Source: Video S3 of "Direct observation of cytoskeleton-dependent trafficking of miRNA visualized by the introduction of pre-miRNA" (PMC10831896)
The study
The authors microinject fluorescently labelled pre-miRNA, a hairpin precursor of microRNA, into the cytoplasm of living cells. They follow its processing and track single particles to learn how miRNA moves and whether actin filaments and microtubules matter.

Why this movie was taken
It is the drug-treated counterpart to films of untreated cells. COS7 (monkey) cells were incubated with cytochalasin D (0.1 µg/mL, 3 h) to disrupt actin filaments and nocodazole (100 ng/mL, 12 h) to disrupt microtubules. The one grey channel is Cy5-labelled let-7a-1 miRNA, tracked about 60 min after injection; the cytoskeleton is not shown. Imaging is by inclined-sheet (HILO) microscopy with a 100× objective. Cy5 blinks, and a strong laser first sends most dye molecules into a dark state. Acquisition was at 20 Hz; playback is 19 times faster than real time. The real interval between movie frames is not stated, and no clock or scale bar is visible.

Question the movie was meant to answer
How do miRNA particles behave over time in cells treated with both drugs?

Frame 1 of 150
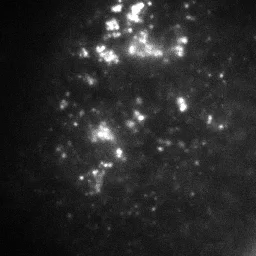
This COS7 cell has been given pre-let-7a-1, the hairpin precursor of a microRNA. In the cytoplasm, Dicer normally cuts this hairpin to a duplex of about 22 nucleotides, and Argonaute keeps one strand as a guide to silence matching mRNAs. Cy5 shows where the labelled RNA is, but not whether a given molecule has been cut, loaded or bound to a target.

Small RNA complexes could spread by diffusion, be slowed by binding to mRNA or large bodies, or ride on organelles pulled by motors. Nocodazole should depolymerise microtubule tracks and cytochalasin D should disrupt the actin meshwork, so the experiment asks which motions survive without them. The loss may be partial: in muscle fibres a roughly forty-fold higher nocodazole dose still left about half of the stable microtubules (PMC10171867). Neither filament is visible here to check.

About an hour after injection, the RNA is very unevenly distributed. Many molecules are packed into irregular, lobed clusters several spots wide, while fainter single puncta are scattered through the surrounding cytoplasm over a weak haze. The clusters may be RNA held in endolysosomes, P-bodies or aggregates; nothing here separates these. A dim zone between the upper and lower clusters might be the nucleus, but no marker shows it. Movement cannot be judged from one frame, and as the laser drives Cy5 dark, fading alone will not mean RNA is lost.

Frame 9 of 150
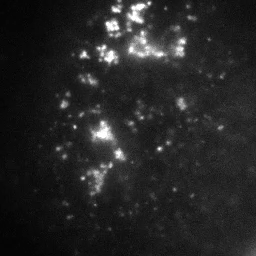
The clustered RNA is held in place while its components shift locally. The large clusters keep their positions and outlines, and none travels across the cytoplasm. Within them, spots change position or brightness by about one spot width, so the cluster at the left edge of the dim zone now shows two lobes. This fits many small RNA-bearing bodies packed together and jostling by thermal motion better than one rigid aggregate, though Cy5 blinking could mimic some of the rearrangement.

The isolated RNA behaves differently on the two sides. On the outer left, nearly every punctum reappears at its own site from frame to frame, probably because it is bound to something large or confined. Right of centre, some bright puncta also persist, but about a quarter of detections show in a single frame, as expected if RNA diffuses through the thin illuminated sheet or blinks; faint noise adds a little to that count. The small central group dims over successive frames without moving away, so dye darkening or a drift out of focus is likelier than transport. No directed run stands out, consistent with lost microtubule tracks but not proof of it.

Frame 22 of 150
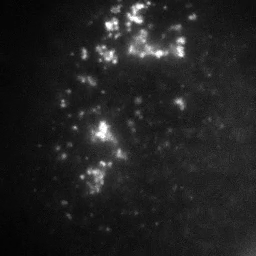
The RNA-bearing bodies stay caged: they rearrange locally but do not travel. The large clusters keep their places, while the small cluster at the upper left goes from a three-spot triangle to an upright pair, and the one at the right of the dim zone repeatedly changes shape and brightness without leaving. Neighbours probably restrain each other's thermal motion, but blinking or slight tilting of a cluster could contribute.

The small central group brightens again and a rounder spot becomes clear above it before it weakens, so much of its dimming is reversible, from focus or blinking. At the dim zone's left margin, a punctum emerges in one spot and grows stronger over about ten frames before easing back. Its RNA is probably bound or confined there; the gradual rise fits a body moving into the illuminated sheet better than one dye switching on.

Several isolated puncta right of centre fade nearly in place, including the brightest, while many on the left persist. That suggests dye darkening, blinking or axial movement, not export or RNA decay. I still see no sustained directed run.

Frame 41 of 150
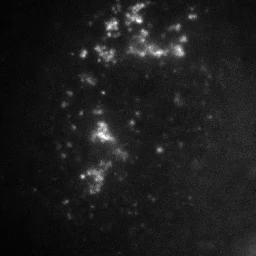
The RNA-bearing bodies remain confined, and no large cluster travels. At the right end of the upper group, one lobe edges away from its neighbour by less than its own width and a gap opens. Such a slow shift suggests separate bodies loosely held together, drifting in a crowded cytoplasm without needing a motor.

Right of the central group, the brightest isolated punctum returns. Its site and a neighbouring one show as a faint, flickering pair; then, from about frame 31, the first brightens into a round punctum that stays put while the neighbour weakens. No particle is seen arriving, and the spot sits where the faded punctum was, so a body has stayed anchored there and come back into focus or had its dyes recover. This makes permanent dye loss a poor explanation for its earlier fading.

The compact group just below the triangular cluster does the opposite, losing brightness and softening to a diffuse patch in place, probably by tilting or sinking in depth. The cluster right of the dim zone fades, partly recovers and fades again in place, as focus changes or blinking would allow. The punctum at the dim zone's left margin now stays bright and fixed, strengthening the case for tethering or tight confinement.

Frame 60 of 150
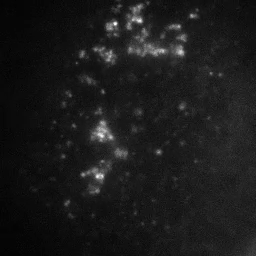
The treated cell still keeps its RNA-bearing bodies close to home, but loosely held ones appear to move in depth as well as sideways. The central group fades, returns as a tilted pair, then ends as broad, weak discs in the same small area. That broadening suggests bodies rocking out of focus on a loose tether, since blinking alone would dim a spot without widening it. The cluster right of the dim zone likewise breaks up, fades and returns as one rounder spot about a spot width away.

Just below the triangular cluster, the group that had softened to a diffuse patch sharpens again into a compact, lobed form, and no particles visibly join it. Its bodies have probably rotated or risen back into focus, so the blur did not mean that its RNA had dispersed.

At the right end of the upper group, the gap I noted persists without clearly widening, which argues against steady pulling apart. The round punctum right of the central group and the one at the dim zone's left margin both stay bright at fixed sites, as anchored bodies would. Two puncta appear late at the far right, with no traceable path, so they do not show transport.

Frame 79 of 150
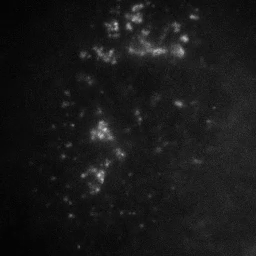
The large RNA-bearing clusters loosen and rearrange without leaving their places, as expected if their bodies are held together by weak contacts or crowding. In the lowest large cluster, a compact bright core gives way to an open, ring-like arrangement. At the upper right, a horizontal bar becomes a more upright pair while its lower neighbour sharpens into one compact spot. Thermal rotation and small tilts could do this without a motor, though unequal blinking could contribute.

The bodies right of the dim zone spread into weak, slanted patches, nearly disappear, then return as a bright, elongated spot close to their starting place. The central group also ends as an upright pair. These returns strengthen the case for loose tethering with excursions in depth.

The round punctum right of the central group drops abruptly just after frame 60 and then flickers, sometimes together with its neighbour, so two separately anchored bodies take turns being visible. The sudden step fits dye switching. At the dim zone's left margin, the fixed punctum instead dims gradually in place, consistent with dye darkening or defocus rather than release.

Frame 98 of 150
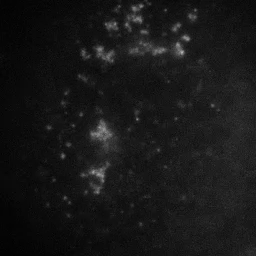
The RNA-bearing bodies keep turning and shifting in depth around fixed positions, and the lobed group just below the triangular cluster now shows this most clearly. It softens, partly recovers, then spreads into a broad haze, while several puncta to its left stay sharp. Whole-field focus drift alone therefore fits poorly, and blinking would not widen it; the group has probably tilted or sunk out of the illuminated sheet, as it seemed to do before.

The central group nearly vanishes, flares as one compact round spot for about ten frames, then ends as a faint upright pair, again close to home. The body right of the dim zone weakens to almost nothing by about frame 85 and reappears close to home in later frames, fading again by the end. The lowest cluster keeps its open arrangement, so that loosening lasts longer than flicker.

One isolated punctum is an exception. Well to the left of the triangular cluster, toward the dark outer side of the cell, it creeps outward by almost one spot width while its neighbours hold still, so the whole cell is not drifting. A residual track, local flow or a moving organelle could carry it. I see no fast directed run.

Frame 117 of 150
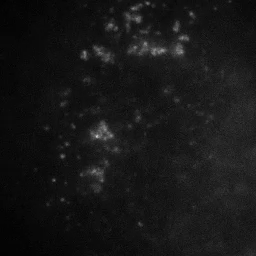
The lobed group below the triangular cluster again shows a reversible excursion: its broad haze gradually breaks into a few weak, separate spots beneath the triangle, which itself keeps its outline. This second emergence from haze in the same place supports bodies tilting or moving in depth on a loose tether, and argues against RNA being lost while the group was blurred.

The lowest and upper central clusters lose parts of their outline. In the lowest, the upper arm stays defined while the lower lobe softens into a weak patch, so the open ring no longer stands out. The upper central cluster's peak weakens relative to its base, leaving a flatter row along the dim zone. Parts of one cluster therefore seem able to move separately, as weakly linked bodies would, although unequal dye darkening could add to the loss.

The central group rounds up, nearly fades and returns as an upright pair close to home. Right of the dim zone, two soft puncta appear late without a traceable path; one may be the earlier body returning. On the outer left most isolated puncta remain nearly fixed, but the creeping one moves outward by almost another spot width. Right of centre about half of the detected puncta last a single frame, against a few percent on the left, so visible RNA there is mostly brief, whether from diffusion or blinking, with some noise.

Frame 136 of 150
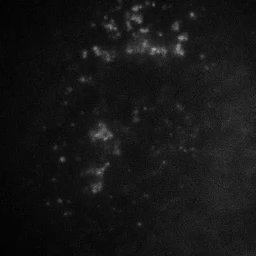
The RNA-bearing bodies keep rearranging within fixed neighbourhoods, most clearly in the lowest large cluster. Its soft lower lobe sharpens and brightens into a compact body while its broad upper arm thins to a slanting branch that reaches a spot already present above it. The lobe's recovery makes defocus or tilt likelier than dye loss. Opposite changes in the two halves support weakly linked bodies moving separately in depth.

The upper central cluster's peak also returns, as a soft dome above the row by about frame 128, so the RNA that seemed missing there was still present and had probably left the sheet.

The central group passes through an upright row, a soft patch and one bright spot before ending again as a faint pair. Such repeated returns suggest confinement, although blinking could set which members are seen. The soft puncta right of the dim zone do not persist, so the earlier body's return there remains unproven. A short row of faint puncta appears farther down on that side, without a traceable path.

The outer-left punctum keeps creeping outward, now about two and a half spot widths from where it was near frame 76, in one direction and without visible jumps. The large clusters stay put, and I see no fast directed run.

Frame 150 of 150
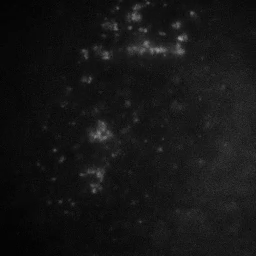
The RNA-bearing bodies end the movie as they began, rearranging in place without crossing the cell. In the lowest cluster, the slanting branch is lost and the upper arm spreads into an arch toward the lower lobe. The triangular cluster briefly sharpens at its apex, then broadens again, and the upper central cluster flattens once more. All fit loosely linked bodies tilting through the sheet.

Below and right of the central group, a punctum shows faintly, vanishes, flares near frame 147 and dims again. It sits at the same site as the round punctum that had faded after frame 60, so one body has probably stayed anchored there while its dyes went dark or it sat out of focus. Right of the dim zone, a soft body disappears and returns as a broad disc close to its starting place, strengthening the case for a loose tether. The outer-left punctum stops creeping and stays where it had arrived.

Throughout, I saw no fast directed run, as expected if motor tracks are lost; the one slow creep is the only sustained displacement I could follow. Confinement seems to persist despite both drugs, so crowding or binding may hold most bodies, although residual filaments cannot be excluded. Fast, unbound RNA would largely escape this view.

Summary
Injected pre-let-7a-1 is normally cut by Dicer and loaded into Argonaute, but Cy5 does not show which molecules have reached either step. About an hour after injection into this drug-treated COS7 cell, the labelled RNA is packed in lobed clusters around a dim, possibly nuclear zone, with isolated puncta nearby. Real elapsed time is unknown, so I give frames.

From frame 1 to 150 the large clusters keep their neighbourhoods while their parts rearrange. The lowest cluster opens into a ring by frame 79, loses its lower lobe to blur by 117 and regains it by 136. The upper central cluster flattens by 117, partly regains its peak near 128 and flattens again by 150. Smaller groups repeatedly blur, fade and return close to home, which suggests bodies tilting or moving in depth on loose attachments. One punctum right of the central group is bright at frames 1–11, again at 33–60, and flares once more near 147 at the same site. Most isolated puncta on the outer left stay within about a spot width or two, but one creeps steadily outward between about frames 76 and 136. The clusters keep only about a third of their brightness by the end and the diffuse signal on the right falls slightly, so dye darkening explains the fading and nothing shows RNA moving into a diffuse pool.

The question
The movie answers this partly. In this doubly treated cell, two kinds of RNA signal are visible. Clusters and most outer-left puncta stay confined for many frames. Right of centre, many puncta last one frame (about a quarter of detections early, about half later, against a few percent on the left), as expected for RNA diffusing through the sheet or for blinking; noise adds to the count, especially as the signal fades. I found no fast directed run. In the study's companion films, where filaments are visible, some particles cross several spot widths in about ten movie frames, so such runs can be seen in this kind of film. Their absence here is consistent with lost motor tracks and suggests that crowding or binding restrains the visible bodies.

It cannot show that the drugs caused this. The companion films are other cells, perhaps at another frame interval, and here neither filament is imaged. Blinking, movement in depth and the unknown interval prevent linking many puncta or measuring diffusion. Fast, unbound RNA would be missed, and clusters may behave differently from single miRNA complexes.

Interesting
1. One outer-left punctum moves about two and a half spot widths outward over some 60 frames (76–136) and then stops, while its neighbours hold still. It may ride a surviving microtubule or actin filament, a moving organelle or local flow. I am fairly sure of the movement, not of the cause. Filament and organelle labels in the same cell, and a higher drug dose, would test it.

2. The clusters remain grouped around the dim zone despite nocodazole. They may be endolysosomes or P-bodies held by membrane contacts or crowding, or simply RNA aggregates. I am fairly sure of the persistence, not of the identity. LAMP1 and DCP1A markers, tubulin staining and drug washout would separate these.

3. Persistent puncta dominate the outer left while brief ones dominate right of centre and inside the dim zone. RNA may be bound on one side and more mobile on the other, but a thicker cell, a different depth in the sheet or weaker binding structures could also explain it; confidence is moderate for the difference and low for the cause. A nuclear and membrane label, a photostable dye and faster imaging would test it.

